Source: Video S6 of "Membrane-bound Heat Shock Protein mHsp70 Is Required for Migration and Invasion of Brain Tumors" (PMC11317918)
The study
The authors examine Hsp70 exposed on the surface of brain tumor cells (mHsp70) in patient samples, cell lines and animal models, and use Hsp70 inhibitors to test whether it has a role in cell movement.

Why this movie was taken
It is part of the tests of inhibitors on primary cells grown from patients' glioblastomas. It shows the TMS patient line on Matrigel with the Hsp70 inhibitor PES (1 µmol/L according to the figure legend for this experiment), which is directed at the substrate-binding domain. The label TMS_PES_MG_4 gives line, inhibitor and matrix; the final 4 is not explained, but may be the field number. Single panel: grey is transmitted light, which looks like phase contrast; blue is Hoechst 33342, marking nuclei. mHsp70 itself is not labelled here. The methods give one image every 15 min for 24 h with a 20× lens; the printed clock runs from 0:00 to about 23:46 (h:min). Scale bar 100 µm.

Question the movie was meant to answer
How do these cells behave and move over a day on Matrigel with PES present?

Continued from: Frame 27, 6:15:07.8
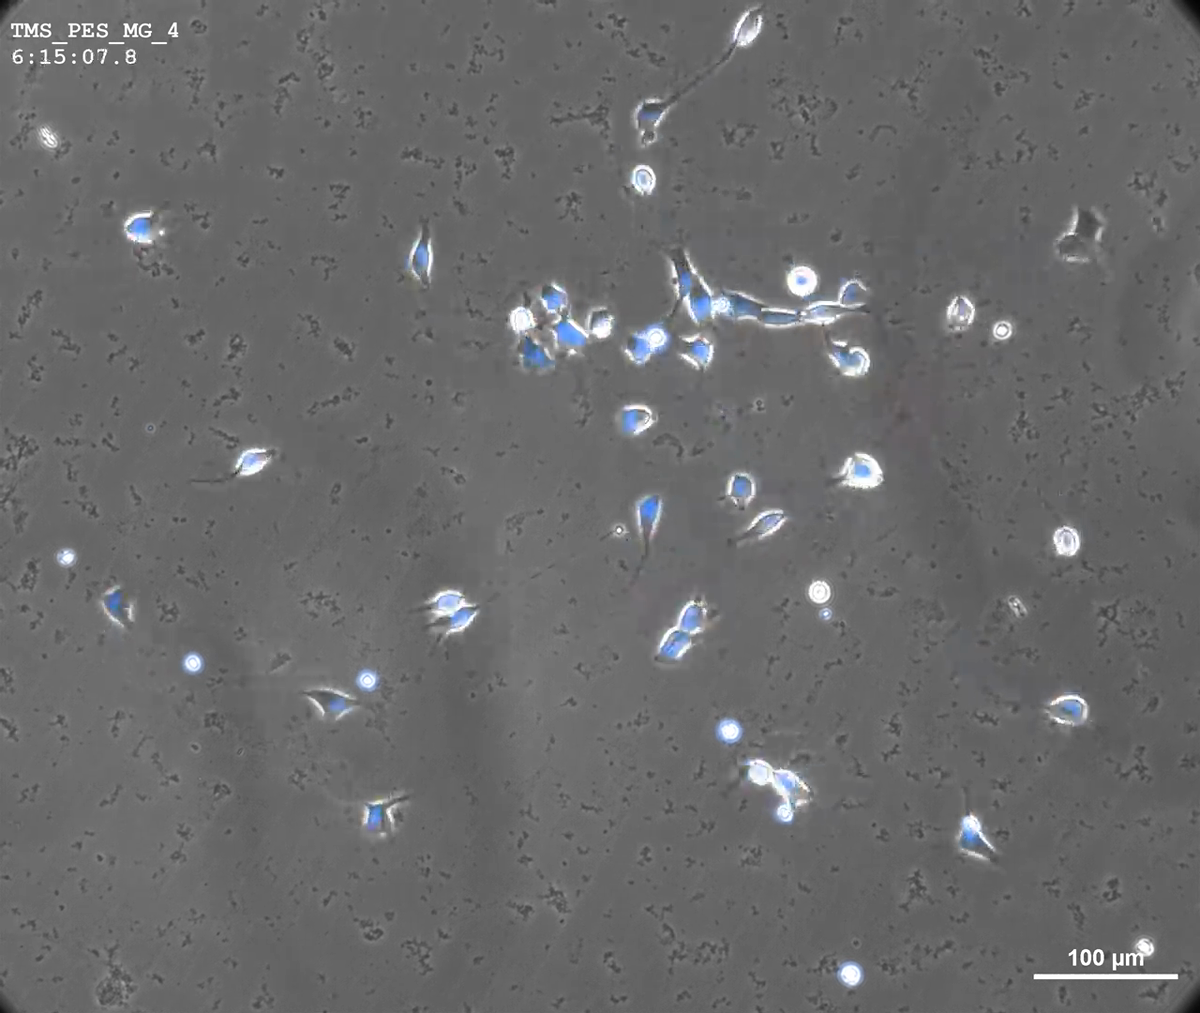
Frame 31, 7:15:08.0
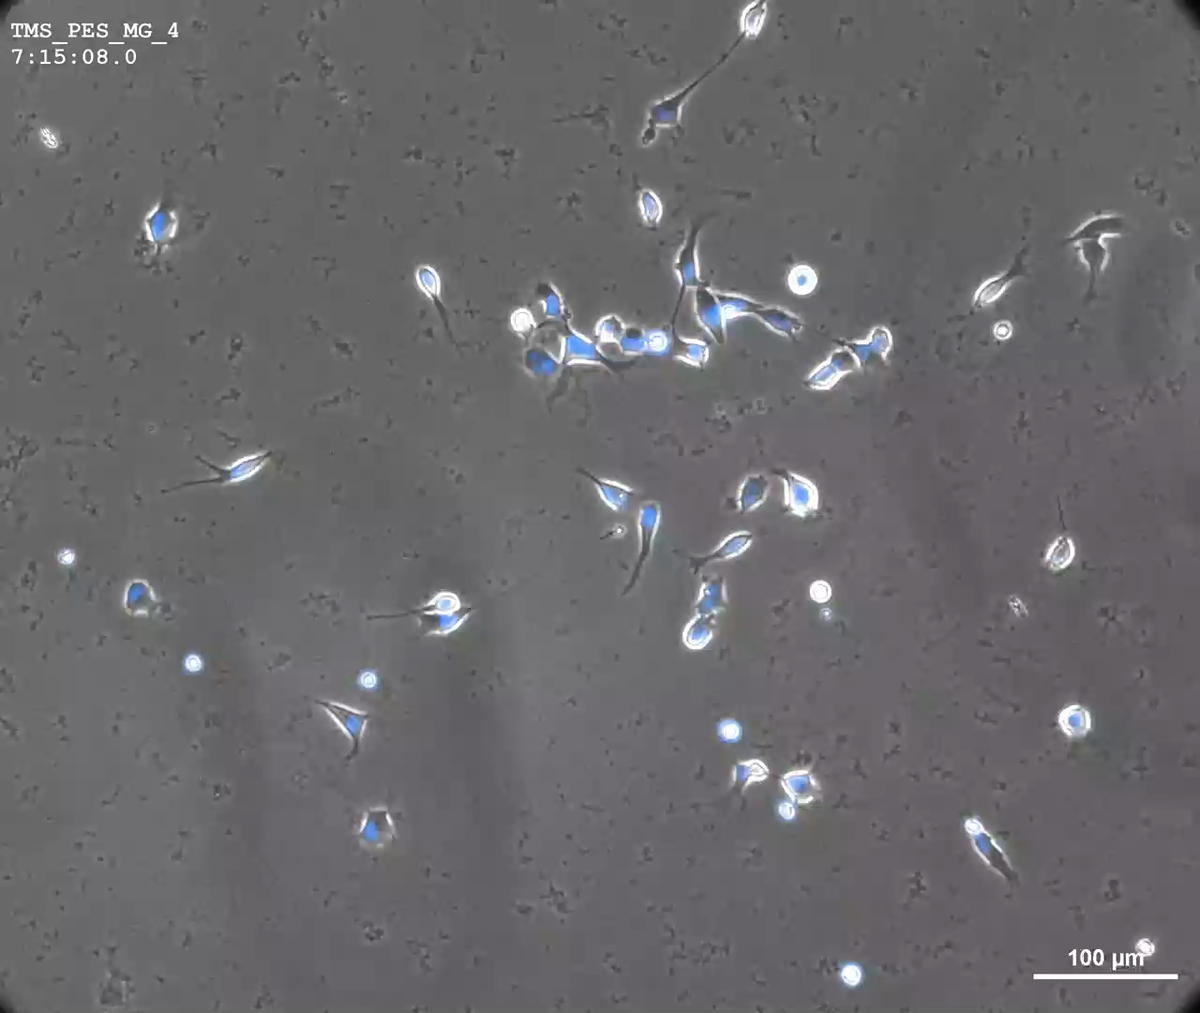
The cells carry long processes in the group and alone, and exchange partners as they move, so spread shapes are again common with PES present. The lone cell left of the group has been lengthening its process since about 6:00, a genuine recovery; many others appear only at 7:15, when the compressed picture refreshes, so they may have been there earlier. The end-to-end chain was temporary: its middle link thins, then parts after about 45 minutes, and the freed end cell meets another just below. Meanwhile cells bridge the gap between the group's left and middle clusters. Probably cell-cell adhesion is weak enough for traction on the matrix to break it.

The cell below the left cluster travels about 50 µm, covering more than half while rounded, then flattens and sends out a process. The bright cell on the group's lower right also moves about 45 µm and flattens beside a neighbour, which argues against death. Rounding is therefore a reversible, motile state for these two.

One lower-right cell rounds up, while the stationary round cell above the former chain, still holding a nucleus, neither divides nor spreads. The two low cells that had just come apart separate further, and one spreads.

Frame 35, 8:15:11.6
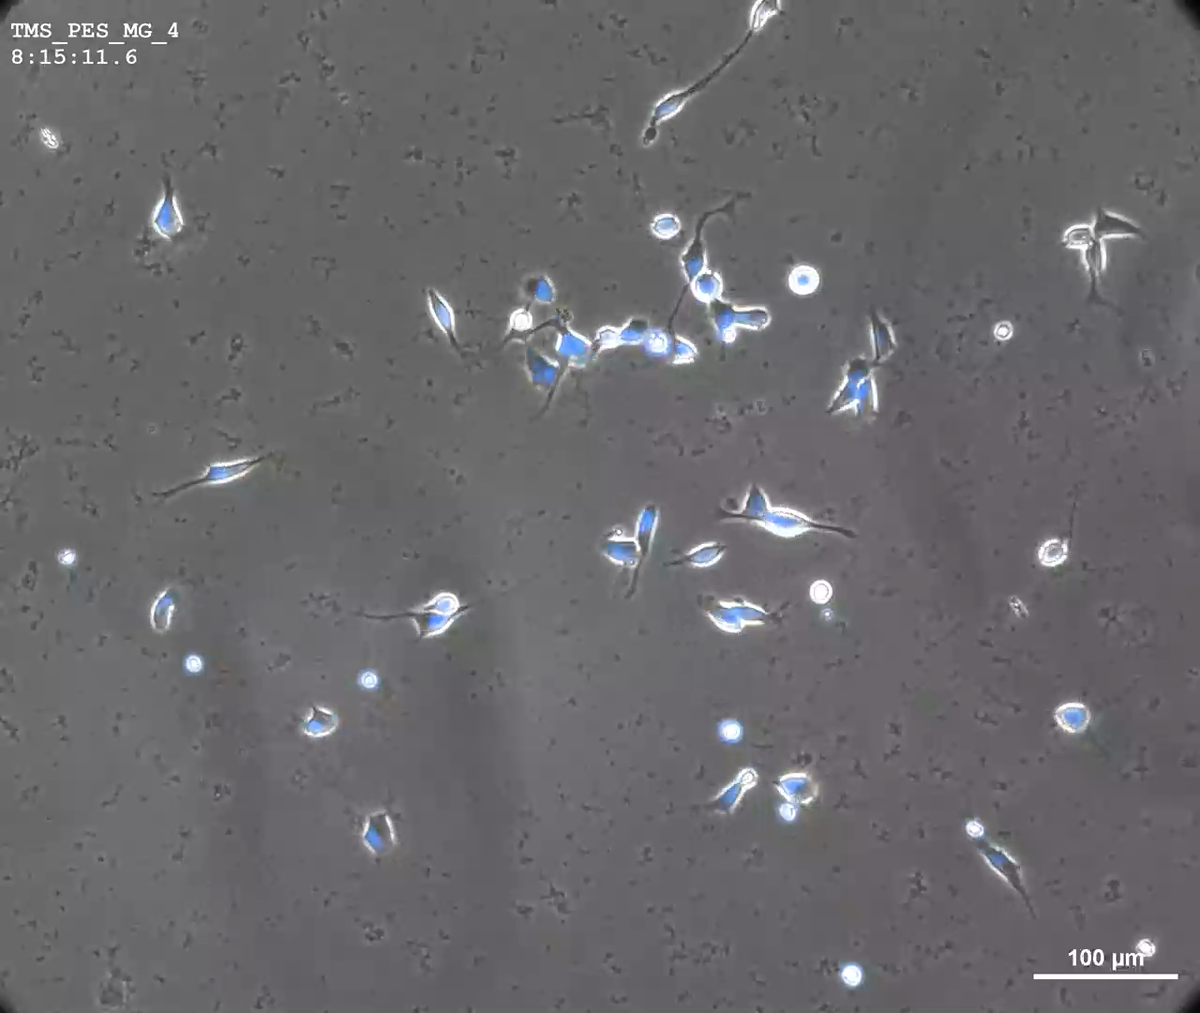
The cells keep moving by both modes with PES present: some spread while others contract, so neither is winning across the field. At the group's lower right, two cells come into contact and the brighter one flattens into a spindle nearly 100 µm long, showing that strong process extension is still possible. A lone cell to the group's left moves only about 13 µm along its own process, a slow case of the extend-and-pull pattern.

The fastest migrant is a weakly Hoechst-stained spindle at the upper right. It rounds within 15 minutes, then travels to a neighbouring pair, about 75 µm in the hour. Rounding is again compatible with motility, and tracking nuclei alone could miss such cells.

Contacts keep being rebuilt. The remains of the chain contract as one cell rounds up against its upper neighbour, probably through actomyosin tension. One left-centre cell slides about 40 µm along its partner, and the lower pair turns roughly a quarter circle. The stationary round cell above the former chain stays undivided.

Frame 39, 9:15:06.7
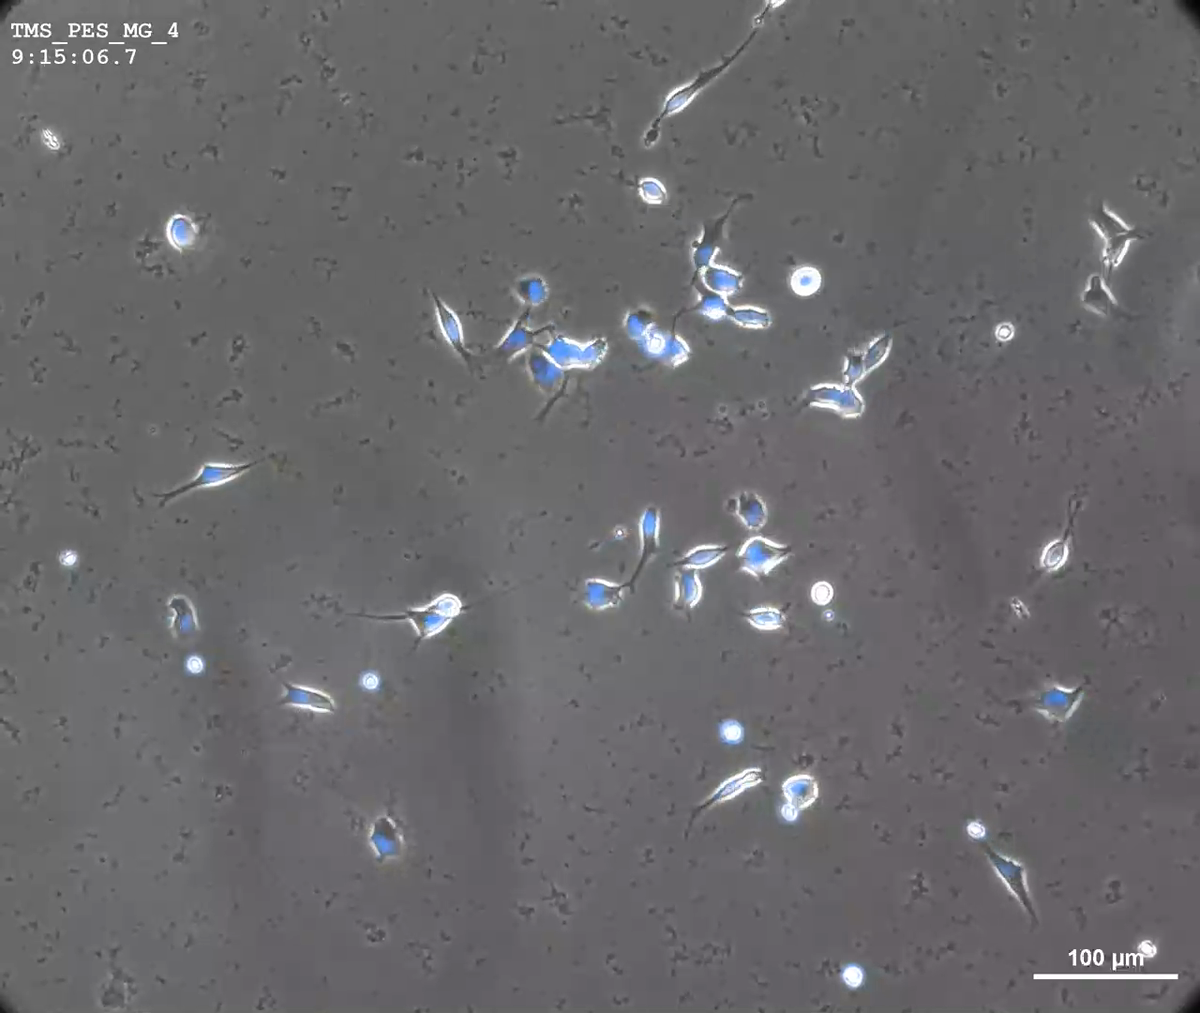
The cells are letting go of one another and re-spreading singly or in new pairs, so rounding keeps reversing with PES present. At the group's lower right, the nearly 100 µm spindle withdraws its long process over about 45 minutes, becomes compact, shifts its nucleus roughly 30 µm and parts from its partner, which also contracts. Actomyosin pulling as adhesions release would explain this.

Just below, the lower pair that had turned as one compact body separates within 15 minutes into its two cells. They have been followed as two since they met, so this is a lost contact and not a division. One of them then meets the neighbouring spindle. The left-centre pair pulls apart too, but a thin process still links its members. The bridging cell between left and middle clusters joins the left one, reopening the gap.

Three rounded cells flatten without dividing: one in the left cluster, one in the former chain and a lone one at lower right. This favours reversible loss of spreading over mitosis or death for them. A lone upper-left cell does the opposite and rounds up.

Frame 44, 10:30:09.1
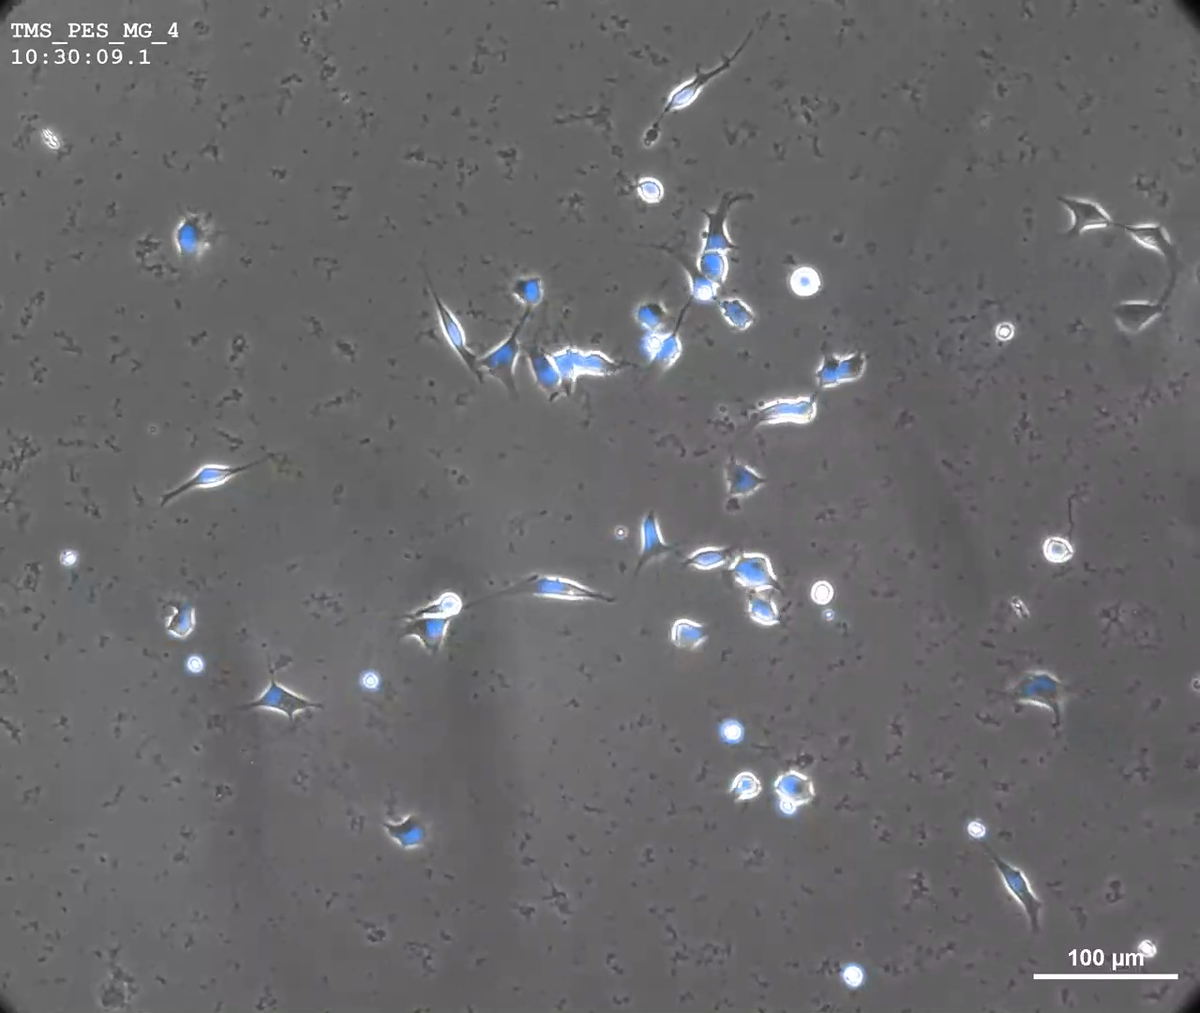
The cells are still switching neighbours with PES present, now partly by following one another's processes. The thin link between the left-centre pair finally parts by about 10:00, and the freed cell stretches into a spindle. It shifts roughly 30 µm along the line of a fine process already extending from the lone two-body cluster to its left. Guidance by that process or by tracks in the matrix is plausible. A process from the upper chain keeps bridging to the middle cluster, as it has since at least 7:15, so some contacts last for hours.

Partners separate elsewhere: on the right, one cell elongates and moves about 30 µm, keeping only a fine contact. At the upper right, three weakly Hoechst-stained cells spread apart, mostly between 9:15 and 10:00, yet thin processes still join some of them, so separation need not break contact at once.

Shape changes remain opposed. The upper-left cell that had rounded is flat again within 15 minutes, while two spindles in the lower field round just as fast. A far-right cell also rounds, leaving a thin strand that is probably a retraction fibre. No clear division appears.

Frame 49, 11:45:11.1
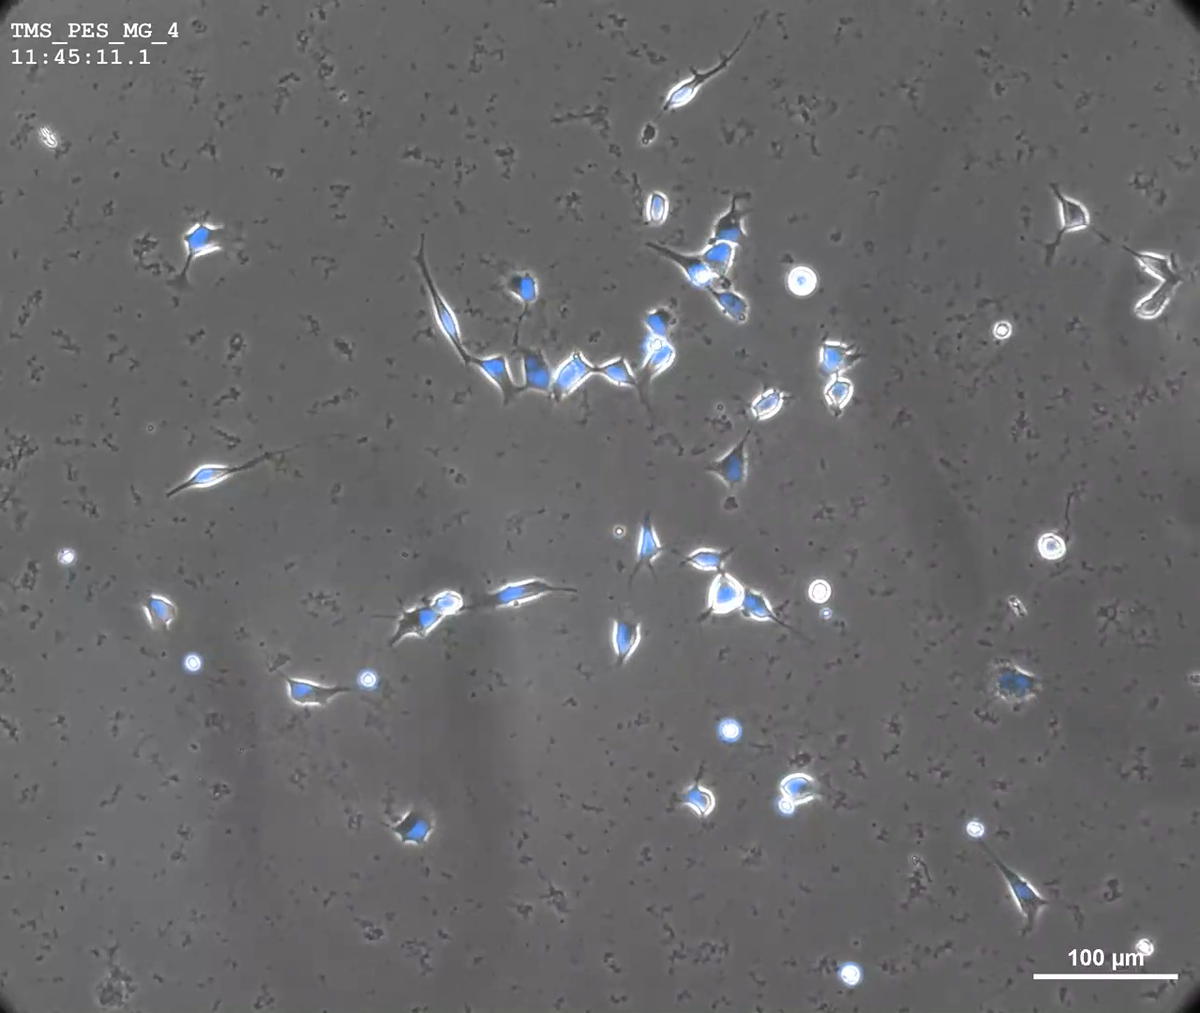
The cells keep relaying between partners with PES present, and one migrates across open matrix while mostly rounded. Below the group's centre, a compact cell travels about 45 µm at roughly 35 µm/h, briefly elongating and rounding again before ending as a short spindle. This cell's shape oscillates while its displacement stays steady, so a long spread form is not required for net movement, probably because short-lived adhesions suffice for actomyosin traction.

Process-led movement persists too. The freed lower spindle shifts another 25 µm, and its process now meets the two-body cluster, supporting guidance by that process or its track. In the left cluster, an elongated body resolves into two, and one bridges to the middle cluster again. On the right, another resolves similarly; one member joins the upper neighbour, leaving a thin strand that is gone by 11:45. Neither rounded first, favouring overlapping cells over division.

A cell below extends a process toward that site at about 11:00, then largely withdraws it by 11:45, consistent with probing that failed to form a lasting contact.

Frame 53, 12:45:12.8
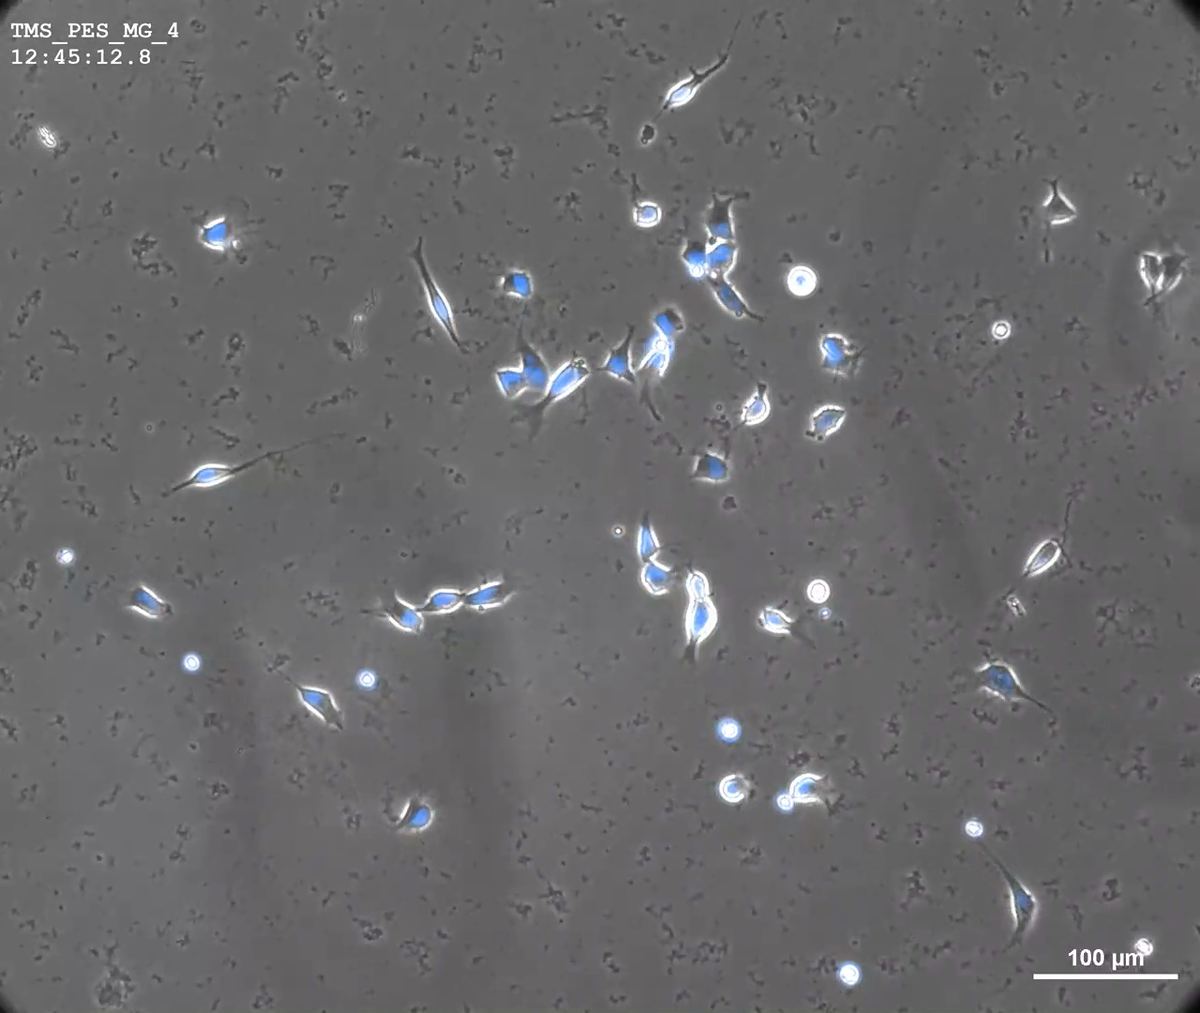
The cells reach new partners either along existing processes or by moving while rounded, still with PES present. In the lower left, the freed spindle withdraws its rear process and advances its nucleus about 20 µm toward the two-body cluster. The three bodies now form a chain, strengthening the case for guidance by the process or its track. The compact migrant below the group's centre instead rounds within 15 minutes and travels about 50 µm in the hour, touching the cell above by about 12:30, so its speed survives the loss of spread shape.

Contacts also fail. The right member of a trio is pulled free by about 12:15 and then contracts, while the other two align and shift 20-25 µm, as expected if traction exceeds cell-cell adhesion. The long spindle at the outer end of the left cluster also separates, letting that cluster's cells bunch together.

The far-right rounded cell elongates along its retained thin strand, so rounding there did not mean death; that strand may have served as an anchor for re-spreading. No clear division appears.

